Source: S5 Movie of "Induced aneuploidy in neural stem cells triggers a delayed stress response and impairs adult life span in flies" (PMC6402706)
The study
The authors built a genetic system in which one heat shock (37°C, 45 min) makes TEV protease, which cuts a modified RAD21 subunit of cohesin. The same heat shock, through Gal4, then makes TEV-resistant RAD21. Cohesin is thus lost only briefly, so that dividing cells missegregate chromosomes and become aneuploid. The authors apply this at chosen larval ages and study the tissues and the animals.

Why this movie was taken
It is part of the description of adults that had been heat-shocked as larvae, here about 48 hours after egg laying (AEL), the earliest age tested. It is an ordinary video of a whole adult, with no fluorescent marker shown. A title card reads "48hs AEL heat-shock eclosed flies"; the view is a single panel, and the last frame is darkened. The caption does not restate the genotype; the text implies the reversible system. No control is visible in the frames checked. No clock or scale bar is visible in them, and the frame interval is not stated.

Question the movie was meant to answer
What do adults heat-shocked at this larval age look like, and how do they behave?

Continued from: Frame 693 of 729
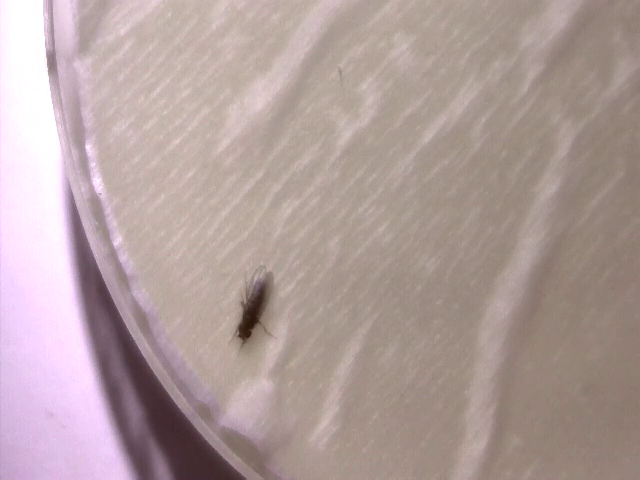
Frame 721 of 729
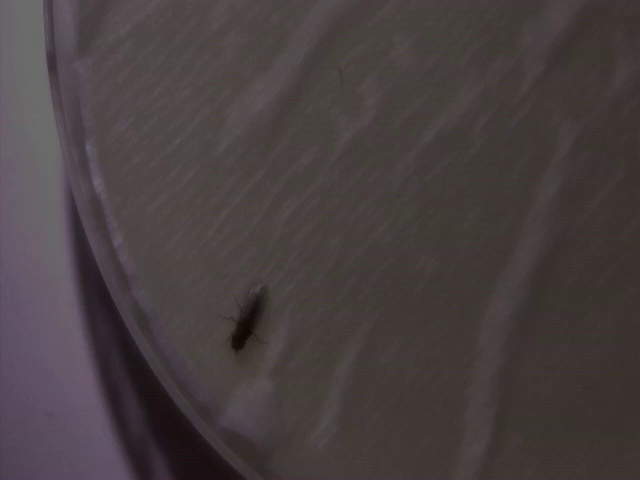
The fly makes one quick advance, then stands, much like its earlier step-and-pause episodes. It first holds nearly still, then its trunk moves forward by about a fifth of a body length on almost the same heading. Over that same short span the middle leg on the dish-wall side reaches outward, and the foreleg tips that had led the head are no longer ahead of it, as expected if forelegs are passed by the body while a middle leg is replanted. Afterwards it barely shifts, legs spread on both sides. The movie's final darkening hides fine foot movements and the wing posture.

The quick advance again argues against weak leg muscles as the main limit, and fits intermittent descending drive to working leg circuits. Across the movie, this survivor has a roughly normal body, stands, regains its feet after being tipped up, steers and walks, but slowly and without a visible escape. That pattern would fit discs compensating better than neural lineages, although cautious healthy flies remain an alternative without controls.

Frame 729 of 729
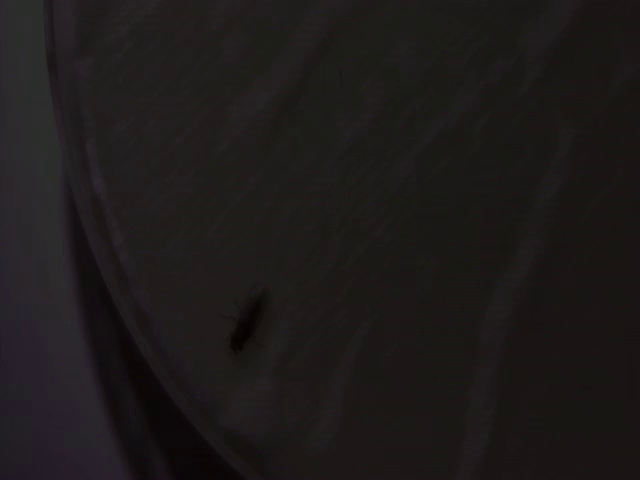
The fly stays in its pause after the quick advance: its head, wing tips and spread legs keep their places to the end, with no step or turn that can be told from noise in the fading picture. Its leg muscles probably hold this stance through steady, low motor-neuron output while the descending drive to walk is off. The stretch is too short to say whether the pause is unusually long.

The last frames therefore add nothing for or against a deficit. Slow, broken walking and the missing escape from the forceps remain the best candidates for a lasting effect of early aneuploidy on brain or nerve-cord lineages. My contrast between repaired discs and damaged neural lineages is a guess, because this movie shows no chromosomes, neurons or disc cells. Heat-shocked flies without cohesin cleavage, given the same prodding, would be needed to separate aneuploidy from heat, handling or ordinary caution.

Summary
An adult fly is built largely by divisions that follow the 48-hour heat shock: imaginal discs make its body wall, legs and wings, and neural stem cells make most of its brain neurons. Brief cohesin loss should leave some daughters aneuploid. In other work, aneuploid disc cells often die, whereas aneuploid neural stem cells stop dividing and differentiate early (PMC4660207). The movie shows only the adult outcome, timed here by frame because no interval is given.

Two flies are visible by frame 161. One turns, walks in bouts and leaves the view by 253; its right wing looks narrow and pointed throughout. The other stands. Forceps approach it (253–337) without provoking escape, then tip its front end off the surface with its legs on the tips (337–369). It is back on its feet by 381. Unprompted, it creeps (383–429), walks about a body length (443–525), then alternates pauses, single steps and another bout (525–721). It stands still to the end (729). Its leg circuits thus support posture, steering and stepping, but progress is slow and intermittent.

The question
The movie answers the question partly. The adults have a recognisable head, thorax, abdomen and legs (161, 253, 383, 597). Three of the four wings look normally expanded, while the walker's right wing does not (161–185). Small defects in eyes, bristles or leg segments would be missed. They behave as walking, upright animals, neither paralysed nor grossly uncoordinated, as shown by the sibling's departure (253), return to a stance (381–383) and spontaneous walking (443–525). The prodded fly walks slowly, in bouts, and neither jumps nor flies from the forceps (253–369).

Whether that is a defect, and whether aneuploidy causes it, is unanswered: only two flies appear, without controls, frame interval or chromosome data. The study's other movies concern a 72-hour heat shock. There, three challenged flies move their legs but stay in place, and in climbing tests challenged flies stay at the bottom while control and brain-rescued flies climb. That points to the brain at 72 hours. The flies seen here appear less impaired, but such different recordings cannot rank the ages.

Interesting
First, the prodded fly keeps its legs on the forceps and regains its stance, yet does not escape. Postural reflexes may be spared while visual escape, or the descending pathway for it, is weakened. Confidence is low, because healthy flies that are still when threatened tend to freeze (PMC6135764). Controlled looming stimuli, given while flies walk, alongside giant-fiber stimulation with muscle recording, would separate these.

Second, walking is slow because steps are rare. A middle foot stays planted for about 36 frames and is then swung forward within two (443–525), and steps reach 0.3 to 0.6 body length (495–497, 599–603, 639–643). This fits weak drive to working legs better than weak muscle. Confidence is moderate for the stepping pattern and low for its cause. High-speed tracking against heat-shocked flies without cohesin cleavage, then cleavage with rescue restricted to the brain or discs, would test it.

Third, one of four wings stays narrow, pointed and dark-tipped through large changes of heading (91–229). A local disc defect, failed spreading after eclosion, injury or a tilted blade could explain it. Confidence is moderate that the asymmetry is real and low for its cause. Scoring wings in many flies against controls, with mounted wings, would help.

